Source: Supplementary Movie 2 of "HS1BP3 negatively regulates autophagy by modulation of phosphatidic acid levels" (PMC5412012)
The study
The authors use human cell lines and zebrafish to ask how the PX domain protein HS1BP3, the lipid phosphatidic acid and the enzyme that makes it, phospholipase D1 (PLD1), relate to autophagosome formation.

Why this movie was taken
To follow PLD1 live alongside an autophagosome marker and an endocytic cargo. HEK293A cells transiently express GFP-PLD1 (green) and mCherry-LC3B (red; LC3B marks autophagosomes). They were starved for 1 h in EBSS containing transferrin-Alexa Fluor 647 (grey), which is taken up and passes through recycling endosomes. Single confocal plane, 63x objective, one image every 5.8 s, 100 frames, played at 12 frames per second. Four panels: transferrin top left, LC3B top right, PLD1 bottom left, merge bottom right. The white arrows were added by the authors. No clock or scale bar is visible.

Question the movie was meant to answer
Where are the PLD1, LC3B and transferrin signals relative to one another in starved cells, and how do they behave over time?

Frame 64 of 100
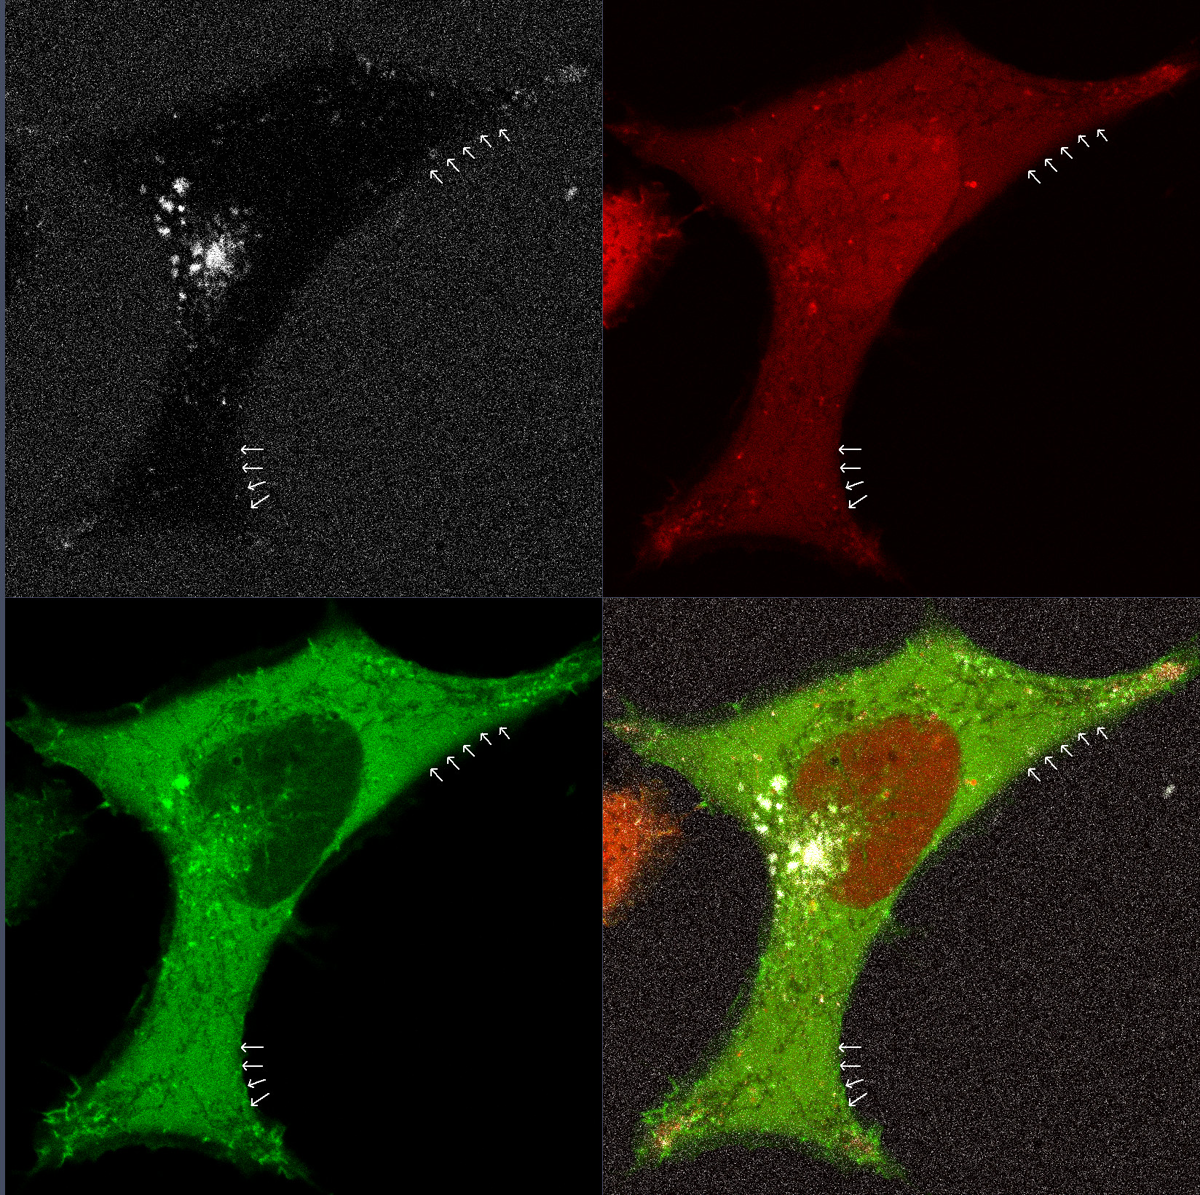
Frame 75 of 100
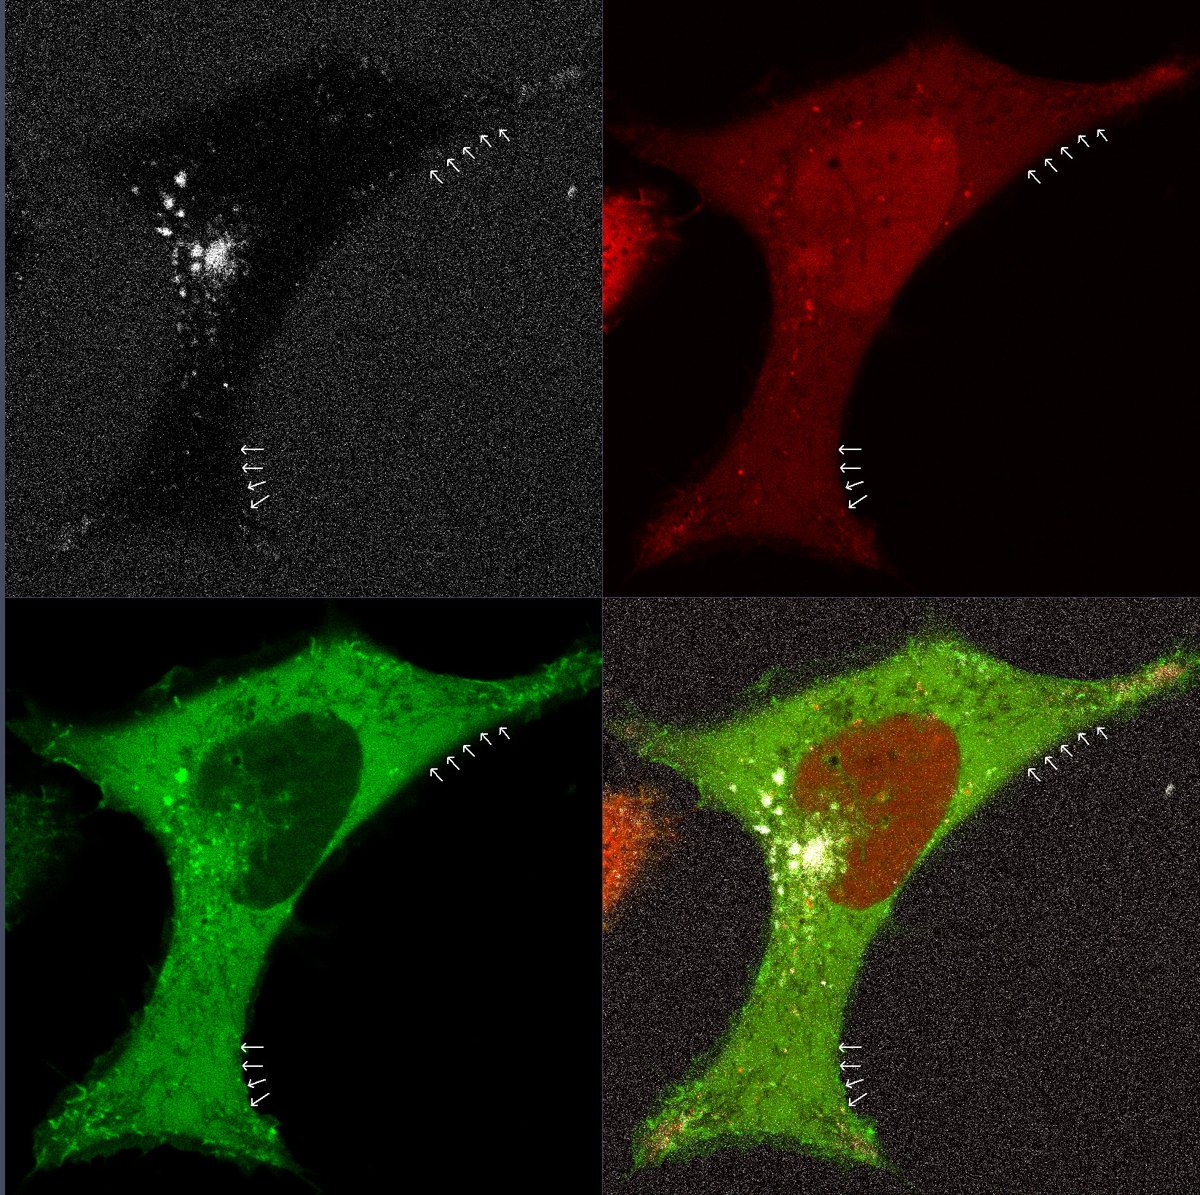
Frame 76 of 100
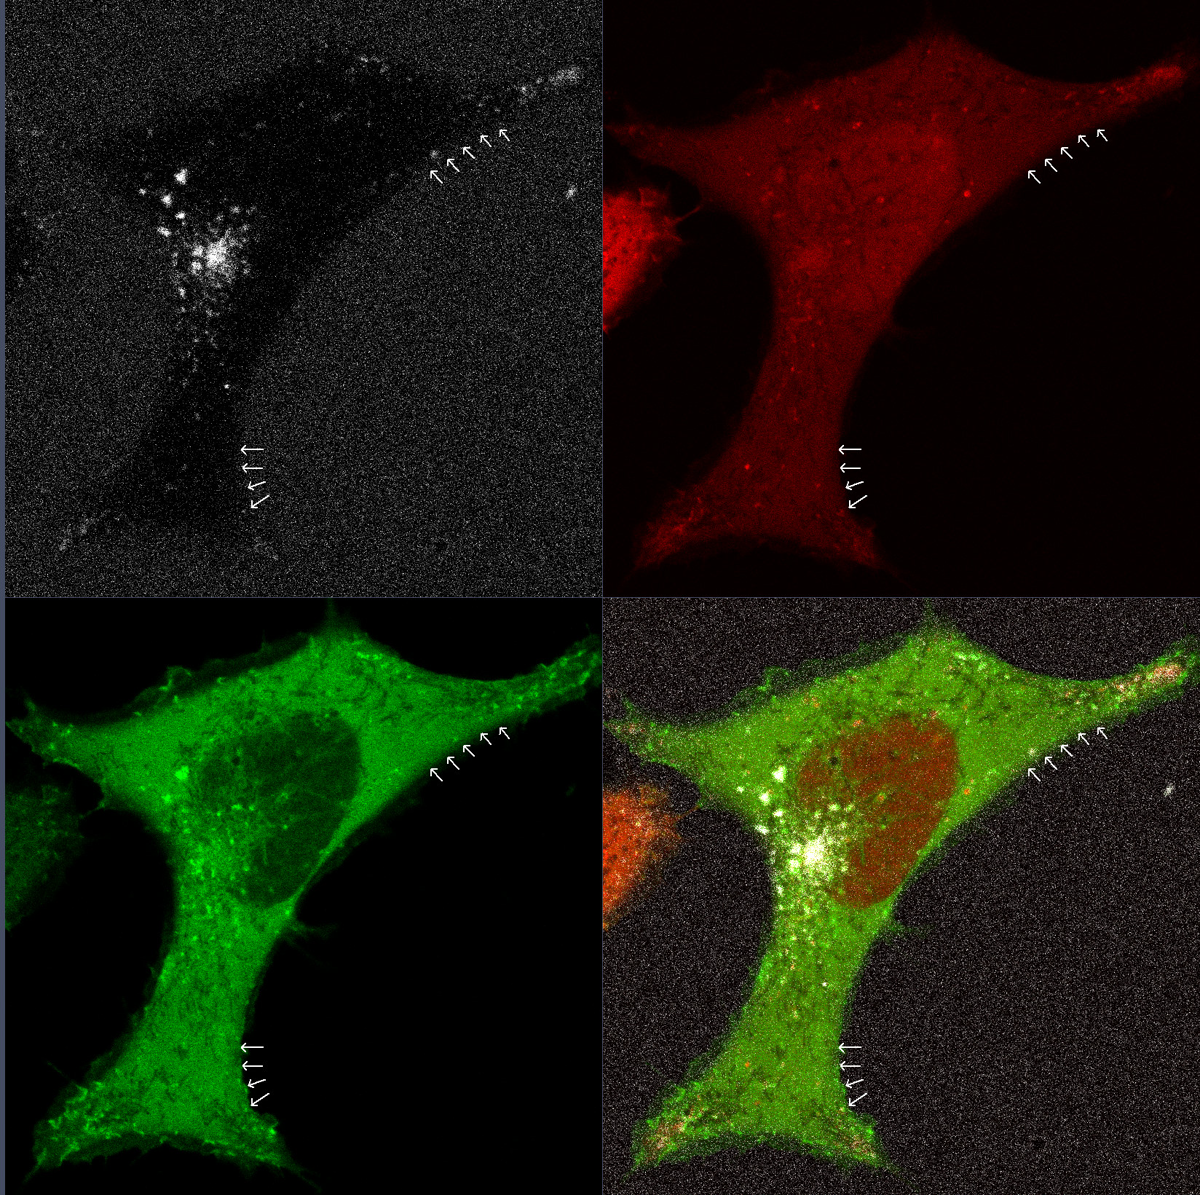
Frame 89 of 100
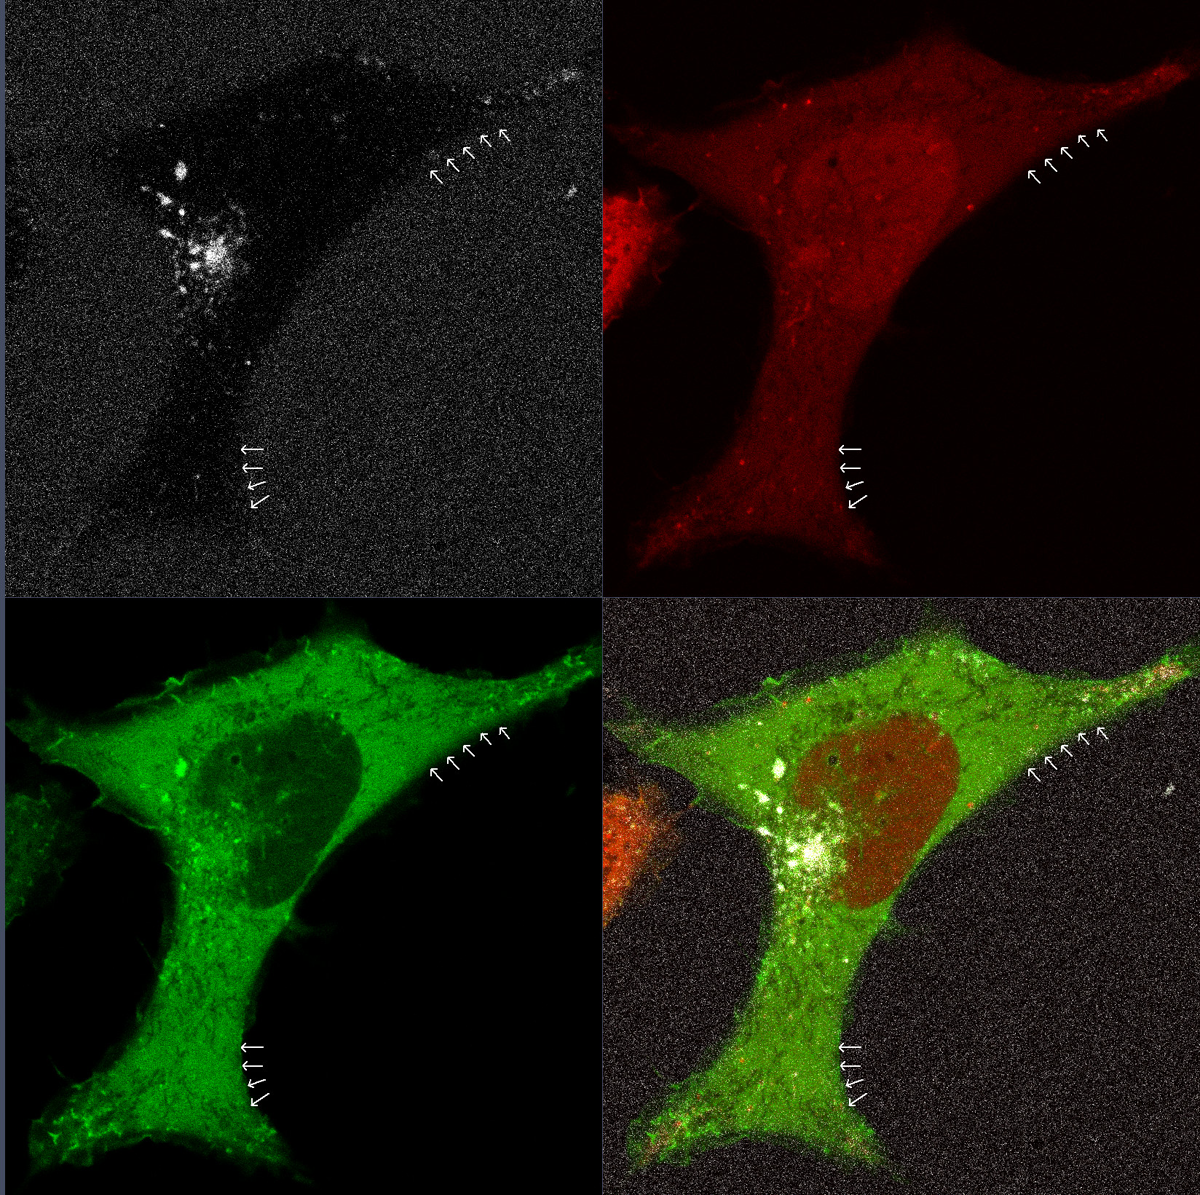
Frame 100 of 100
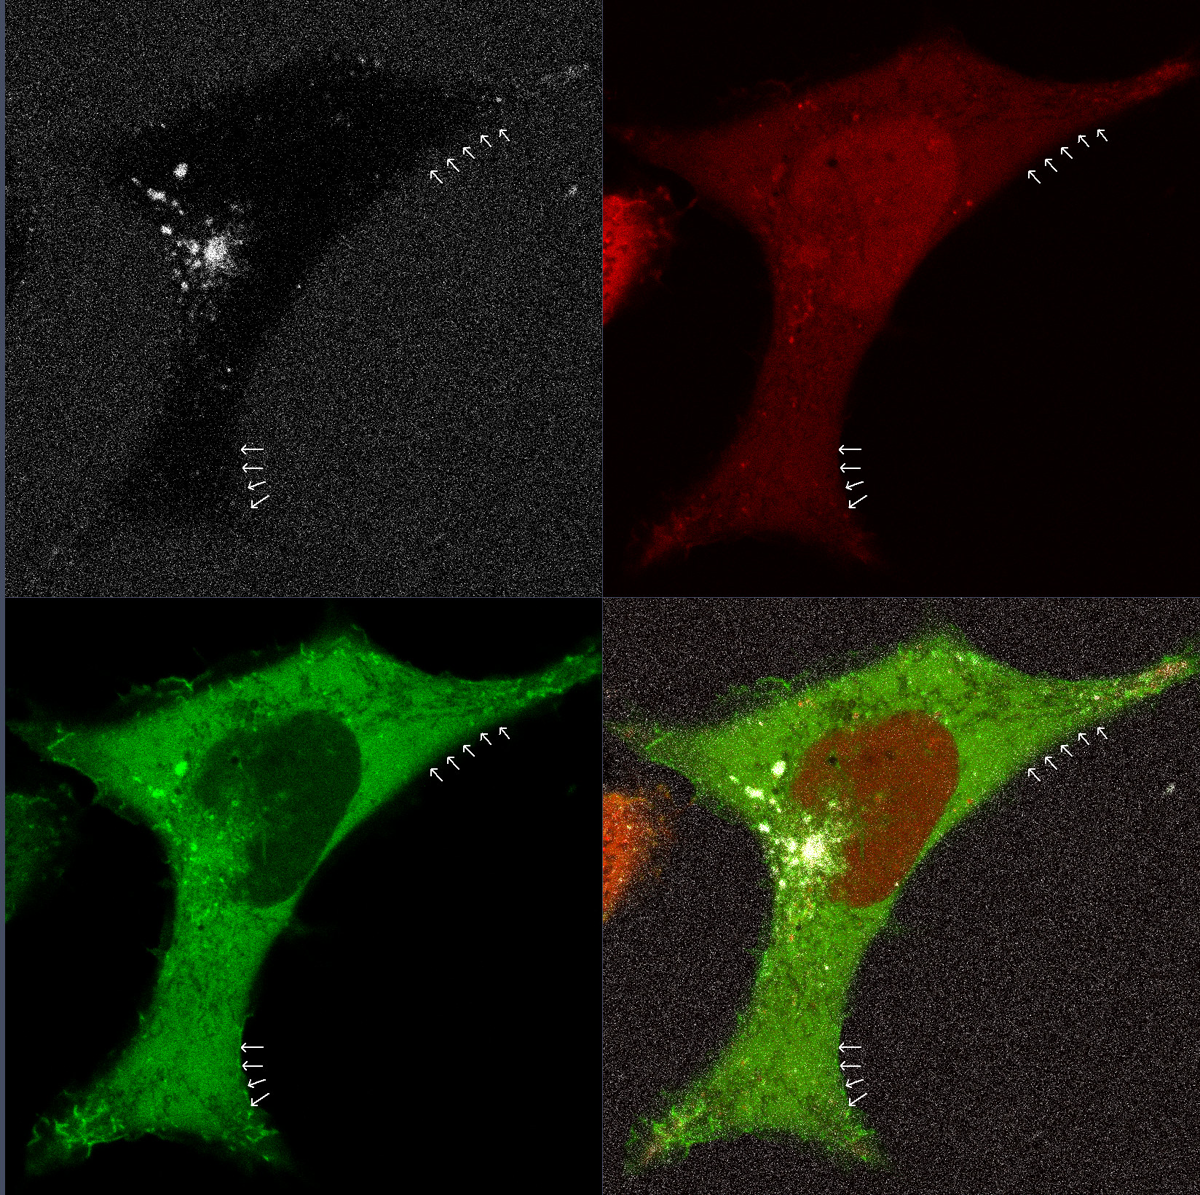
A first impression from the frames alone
A rounded LC3B body draws out a lasting tubule that later becomes beaded. Seen: a bright rounded LC3B body (frames 60 to 64) becomes a curved, elongated form at frames 68 to 71, then a body with a strand, then fine strands that persist and end as a beaded row. Transferrin and PLD1 lie beside it but are not obvious on it. Established: LC3-positive projections from recycling endosomes and tubulating autolysosomes have both been described. Inference: the setting beside the recycling hub favours an endosome-linked structure, but the near absence of transferrin argues for a lysosomal or sorted membrane. Lysosome reformation is usually reported after longer starvation, so its timing here would be unusual.

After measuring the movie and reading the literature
A rounded autophagy body grows a tail
In one starved cell, one rounded body marked by the autophagy protein LC3 grew a tail within about half a minute and a thin LC3 strand then stayed at the spot for minutes, although a focus jump between the two means they are only probably the same structure.

This rests on one event in one cell, seen in 1 of 3 movies. No lysosomal, RAB11 or WIPI2 marker and no z-stack was recorded, so which organelle it is cannot be tested here.

What is seen first is growth of a tail. A rounded mCherry-LC3B body sits below the transferrin hub from about frame 30, earlier than the first reader thought. It moves little (largest step 5.8 px, frames 44-75), then its long axis goes from 10 px at frame 62 to 22 px at frame 70, and the traced path reaches 32 px at 69-72. All of this precedes the next focus step.

What follows is less secure. At 75/76 the focus jumps, and the abrupt change to strands falls on that jump. The site of the lasting limb is at noise before it and bright after it. A shared knob at frames 73-78 and focus-matched frames favour one structure that changed, but I give about one chance in five that the later strand is a different object brought into focus. Long outlines occur in 31 of 34 frames after 66 against 4 of 57 before, yet the earlier window does reach 15 px, and the same length test fires on clusters and a cell edge in the sister movies. Beading and fission are not shown.

Green signal is on the path in 7 of 9 windows, correcting the first reader, although it is nearly absent from the bright body at 73-75. Transferrin is raised clearly in only 1 of 9 windows, on the upper limb, while other LC3B puncta nearby are transferrin-rich.

An autolysosome or late endolysosome that tubulates is the leading explanation, at about 50%. It is inferred from the behaviour of mCherry-LC3 in the nearest paper opened, PMC4585463, where over 90% of drug-induced LAMP1 tubules carried the signal. A recycling-endosome projection remains possible, although published fingers close into round bodies, the reverse order. What drives the growth is untested.

Supplementary Figure 5c labels this very cell GFP-HS1BP3, against the movie's GFP-PLD1 caption, and shows the reverse for the Movie 3 cell. The diffuse signal fits HS1BP3 better, so no statement about PLD1 from this movie is safe until that is settled. Figures 3, 5, 6 and 7, the searched text, the supplement and the review file show no such tubule. I call it a new case of a known kind, of modest interest.

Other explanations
(a) LC3-positive recycling-endosome projection or open phagophore, about 20%. For: beside the transferrin hub, transferrin on the upper limb in 1 of 9 windows, starvation, LC3-positive fingers seen live. Against: transferrin not raised in 7 of 9 windows; fingers close INTO round structures, the reverse order, and are very occasional in control cells. (b) Real tail at 66-75, but the strand after 76 is another structure brought into focus, about 20%. For: focus step, limb site at noise before it. Against: shared knob at 73-78, focus-matched frames show less strand before; nuclear area is only a proxy for focus. (c) Separate puncta or a tubule touching the body by chance, about 8%. For: the pre-event window reaches 15 px in 1 of 57 frames. Against: teardrop-to-tail growth over 64-72, 31 of 34 long frames. (d) Bleed-through or noise, about 2%. Against: nucleus bright in red, dark in green; body at 73-75 bright in red without green.

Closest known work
Nearest, opened in passages: PMC4585463, live mCherry-LC3 signal in LAMP1-GFP tubules, U2OS, VPS34-IN1 1 h. Same: mCherry-LC3 tubules. Differs: drug, fed cells, lysosomal marker shown, no HS1BP3 or PLD1. Left as new: a single starved HEK293A example with a green HS1BP3-or-PLD1 signal on it. PMC6697732 (opened in passages): WHAMM-dependent autolysosome tubulation with locally enriched cortactin, 4-8 h starvation, NRK. HS1BP3 binds cortactin. PMC11135841 (opened in passages): LC3-positive fingers from recycling endosomes; same setting, reverse shape order. PMC4654845 (opened in passages): review, PLD1 on lysosomes in amino-acid stimulation; no tubules in those passages. PMC5896254, PMC5891424, PMC7888711, PMC10561555: search listings only, not opened.

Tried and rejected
Rejected as full explanations: chance puncta (null windows); pure refocus, though it remains possible for the part after frame 76; bleed-through; panel misregistration (best shift 0-1 px); repeated frames (differences 13.0-13.8); saturation (2 px). Lateral jump at 75/76: none measured, but the red channel returned exactly zero at every step tested, so that check may be insensitive. Not established: beading, fission, same strand across the focus step, clean automatic negative in sister movies. A check returned nothing and was redone.

